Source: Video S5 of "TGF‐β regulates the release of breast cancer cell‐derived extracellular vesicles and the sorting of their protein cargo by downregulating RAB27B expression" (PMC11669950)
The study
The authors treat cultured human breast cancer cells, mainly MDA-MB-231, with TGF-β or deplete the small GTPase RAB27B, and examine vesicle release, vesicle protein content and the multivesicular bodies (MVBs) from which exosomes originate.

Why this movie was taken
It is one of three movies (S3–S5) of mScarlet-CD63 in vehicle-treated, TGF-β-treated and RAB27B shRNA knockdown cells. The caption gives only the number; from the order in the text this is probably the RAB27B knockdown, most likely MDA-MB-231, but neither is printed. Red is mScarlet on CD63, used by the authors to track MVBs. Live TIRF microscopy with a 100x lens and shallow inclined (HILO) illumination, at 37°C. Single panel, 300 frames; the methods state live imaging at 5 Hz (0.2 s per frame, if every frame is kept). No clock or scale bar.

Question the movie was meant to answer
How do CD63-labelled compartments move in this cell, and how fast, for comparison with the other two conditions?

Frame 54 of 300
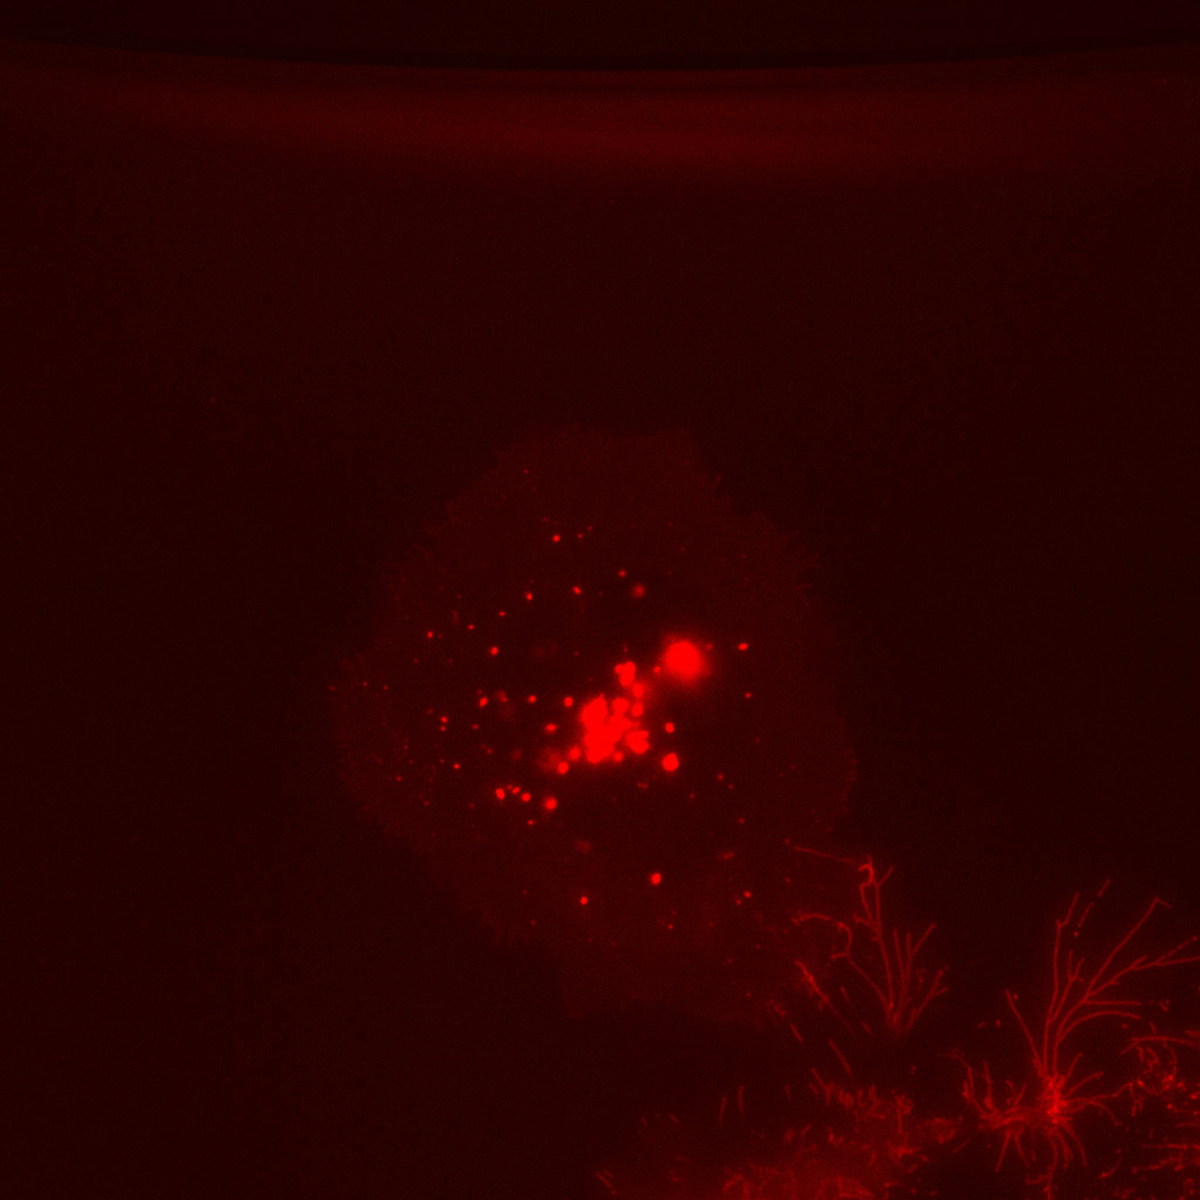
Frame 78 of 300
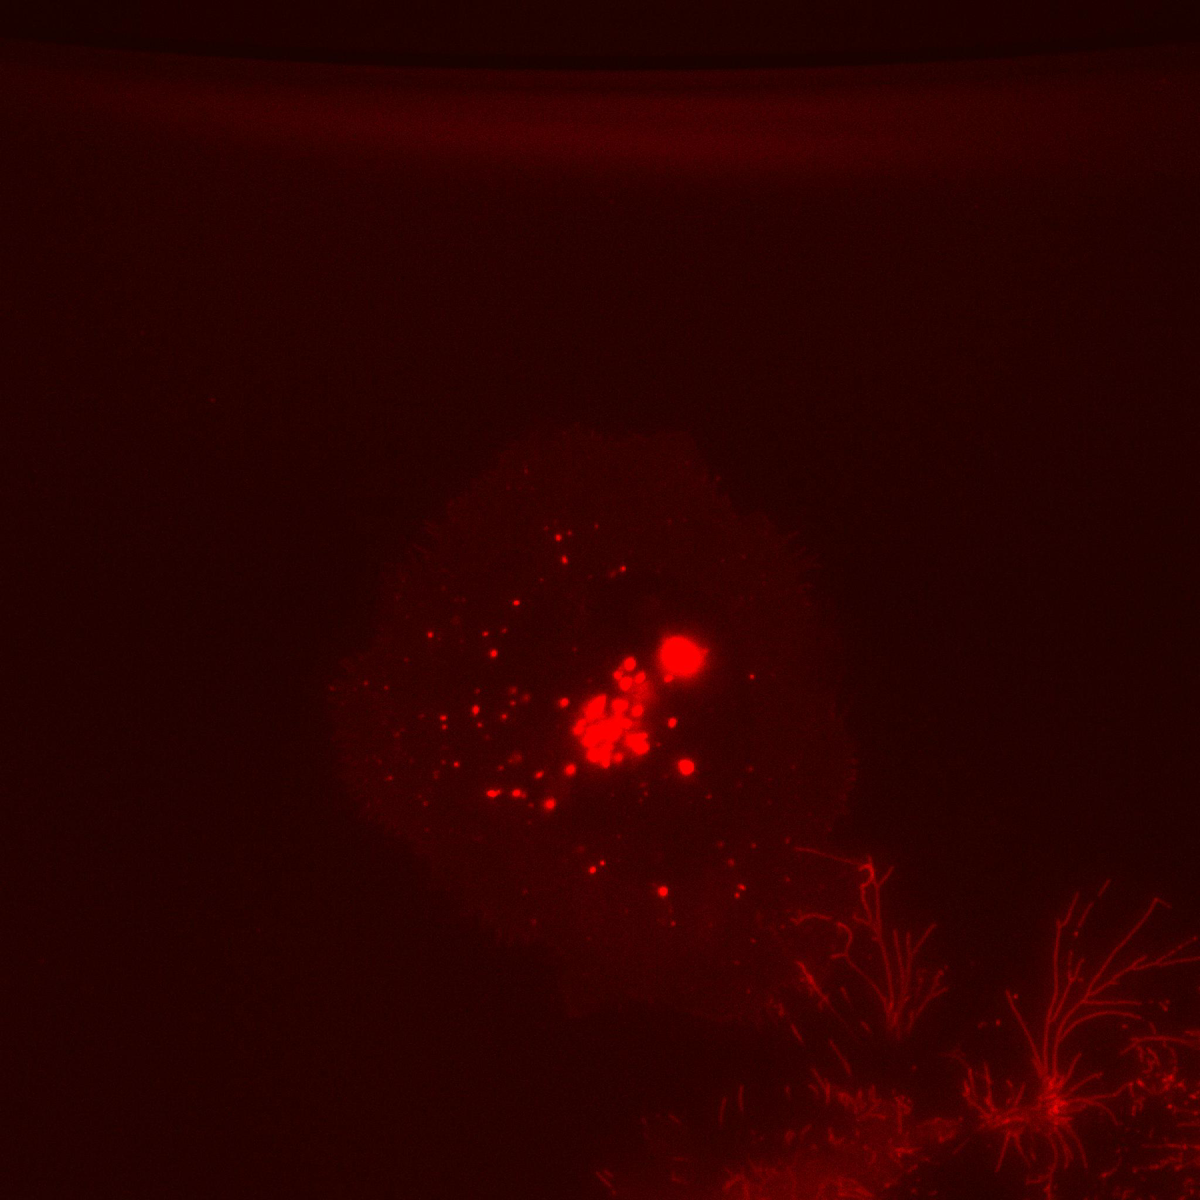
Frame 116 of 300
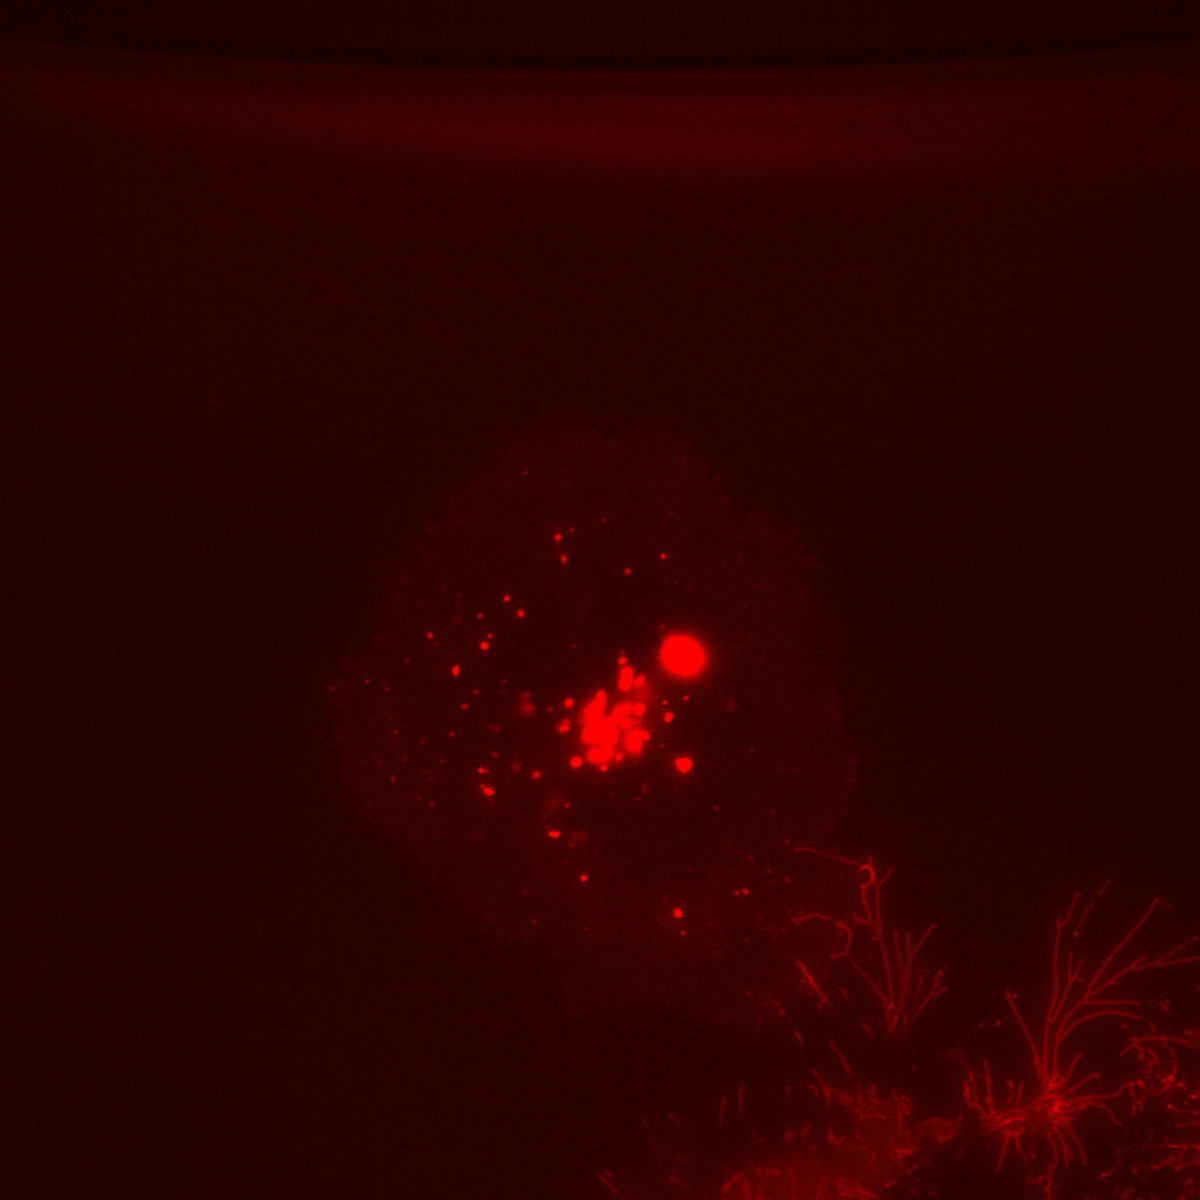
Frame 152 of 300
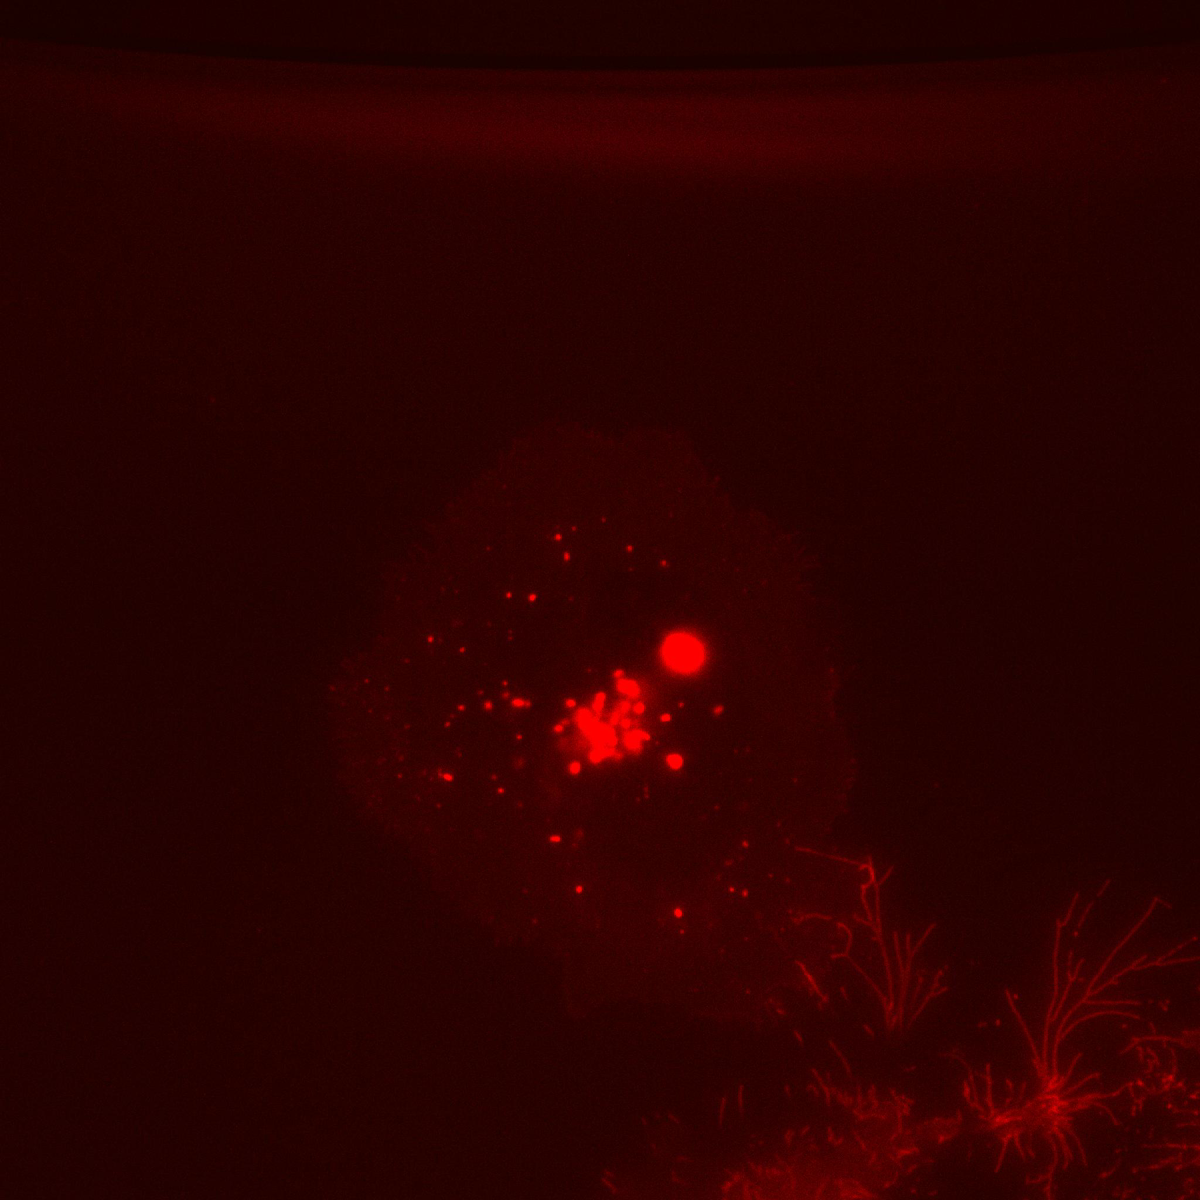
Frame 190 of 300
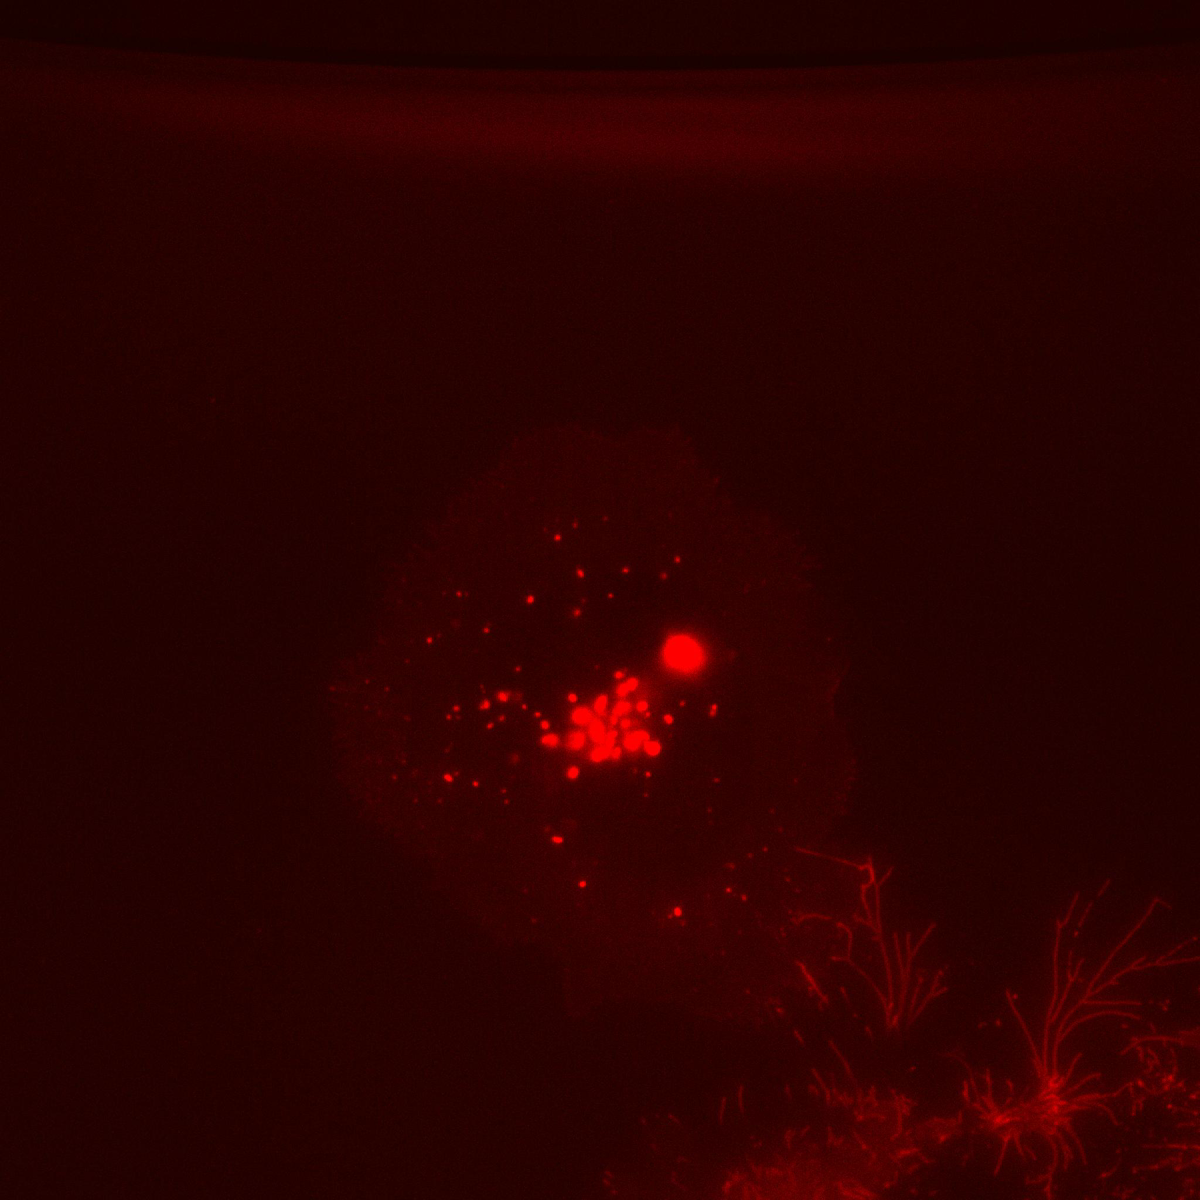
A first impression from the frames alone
One CD63 compartment surfaces, runs outward, then parks for about 40 s without vanishing. Seen: a hazy body sharpens near frame 52, moves outward by roughly one giant-body diameter until about frame 103, then stays almost exactly in place to frame 300 while a small companion shifts around it. If every frame was kept at 5 Hz, it is parked for about 39 s. Known: MVB delivery is expected to include approach to the cell surface, arrest and possible fusion. Inference: this whole arrive-and-arrest sequence makes it the movie's best candidate for a docked but unfused MVB. The notes describe its parts separately. Tethering to cytoskeleton or another organelle would look similar.

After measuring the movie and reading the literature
A vesicle comes into focus, travels, then parks
In one cell, one bright CD63-labelled compartment comes into focus, travels outward for about 10 seconds and then stays in place for at least 40 seconds without visibly fusing, but parking like this is common and the lighting cannot show whether it is attached to the cell surface.

The missing test comes first: nothing in this file can show whether the parked body touches the plasma membrane. The convoy and hub ideas in my first version were tested against controls and did not hold up.

The sequence itself is real, for one body in one cell. A hazy, ring-like CD63 compartment is present from frame 1, briefly sharpens around frames 26-29, blurs again and becomes sharp for good near frame 51. No haze remains when it leaves, so it is one organelle. It moves 48 px outward in bursts separated by pauses and arrives by about frame 100. For the remaining 201 frames, about 40 s at the stated 5 Hz, it stays within 3.3 px of its mean position while neighbouring threads drift by about half a pixel at most. It dims by about one fifth, like the cytoplasm, so no fusion is seen, although its clipped centre could hide a small loss.

Parking is ordinary. In this cell 46 of 370 tracked spots stay put for at least 100 frames, as do 36 of 178 in Video S3 and 37 of 226 in Video S4. At least two other bright spots in this cell convincingly arrive and remain to the end. The complete sequence was not shown in S3 or S4; my scan for it failed its own positive control.

Docking remains possible. But illumination was inclined rather than strictly evanescent, and the body was bright while well out of focus, so sharpening shows downward movement, not contact.

A small carrier did precede the body along nearly the same route, and a companion shared its last step. However, shared steps occur in 6 of 261 close pairs and 22 of 1170 distant pairs, about 2% in both, and five of eight other bright parked bodies have more small spots around them. These features are described, not used as evidence for a tether.

The most economical reading is an ordinary long pause of a late endosome or MVB, with membrane docking as a serious rival. In the text and Figs 1, 2 and 4, the source paper reports pooled speed and fusion rates, not single-compartment arrest. The nearest opened paper, PMC11605659, already classifies CD63 compartments that arrive and stay confined. What remains is one clear further example in a breast cancer cell.

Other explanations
1) Docked but unfused MVB at the ventral membrane, about 35%. FOR: sharp in the same image plane as cell edge and threads; 40 s arrest; no loss beyond bleaching. It resembles the 'docking' class of PMC11605659 (appears, then confined to the end, over 5.92 s), but that used a 0.3 um region and no scale is printed here. NOT DECISIVE: HILO set at 1 degree, and the body gave 11,000-16,000 units (rising briefly to about 19,000 near frame 21) while defocused against 20,000-24,000 when sharp, so illumination is not a thin evanescent layer and focus does not prove contact. The companion's shared step no longer counts against docking. The deciding tests, true TIRF at two depths and pHluorin, cannot be run on this file.
2) A special cytoskeletal stopping site or hub, about 5% (narrower form of the favoured reading): not supported against parked-body controls.
3) Two different organelles, under 3%: continuous centroid, haze vanishes.
4) Stage or focus drift, under 2%: threads stay put, nearby spots sharp while this body was hazy.
5) Completed fusion, about 1%: body persists with bleaching-like dimming.
The categories overlap, so percentages are rough.

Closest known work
PMC11605659 (opened), nearest: TIRF of CD63 compartments in beta cells, classed as docking, undocking or visiting; docking means appearing and staying confined to the end, over 5.92 s. Same: arrival then arrest without release. Differs: cell type, defined 0.3 um region. Left as new: only one further example, with its lateral run, in a breast cancer cell under HILO.
PMC12937800 (opened in part): cargo alternates runs with long pauses, possibly from transient tethering. Same: stop-and-go and wobbling pause.
PMC6080937 (opened in part): MDA-MB-231 MVB exocytosis after ionomycin, and cites Rab27a docking. Differs: fusion, not arrest.
PMC5839777 (opened at search terms only): CD63-pHluorin fusion; passage found is post-fusion.
PMC7190671 (not opened; abstract only): pHluorin_M153R-CD63 reporter; PMC11605659 says its mScarlet version followed MVBs before fusion.
Ostrowski 2010 was not found in the search.

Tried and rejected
Two organelles and drift: rejected. Fusion: no loss beyond bleaching. Rarity of parking: rejected. Hub: not above other bright parked bodies. Convoy: shared steps not enriched in near pairs. Rigid link: weak correlation.

Automated arrivals that park to the end (S5 5 including this body, S3 1, S4 1) checked by eye: in S5, (582,849) and (458,591) are convincing, (407,718) is dim, (367,708) unclear; the S3 case is in a crowded centre and ambiguous; the S4 spot is not clearly in place at frame 299, so that call is withdrawn.

Haze-to-sharp scan: 6 hits in S5, 0 in S3, 0 in S4, but it missed this body, so the zeros count for nothing. By eye, S5 shows haze replaced by a sharp body at two other places (about frames 69-75 and 84-87), identity untracked; a haze in S4 stays hazy through the sampled frames.

Light 8-15 px from the site rises as the body arrives and may be optical glow. A check gave no output; the puncta part of a check and all of a check had an indexing error and were redone as 22 and 23. No um/s: pixel size is not printed.

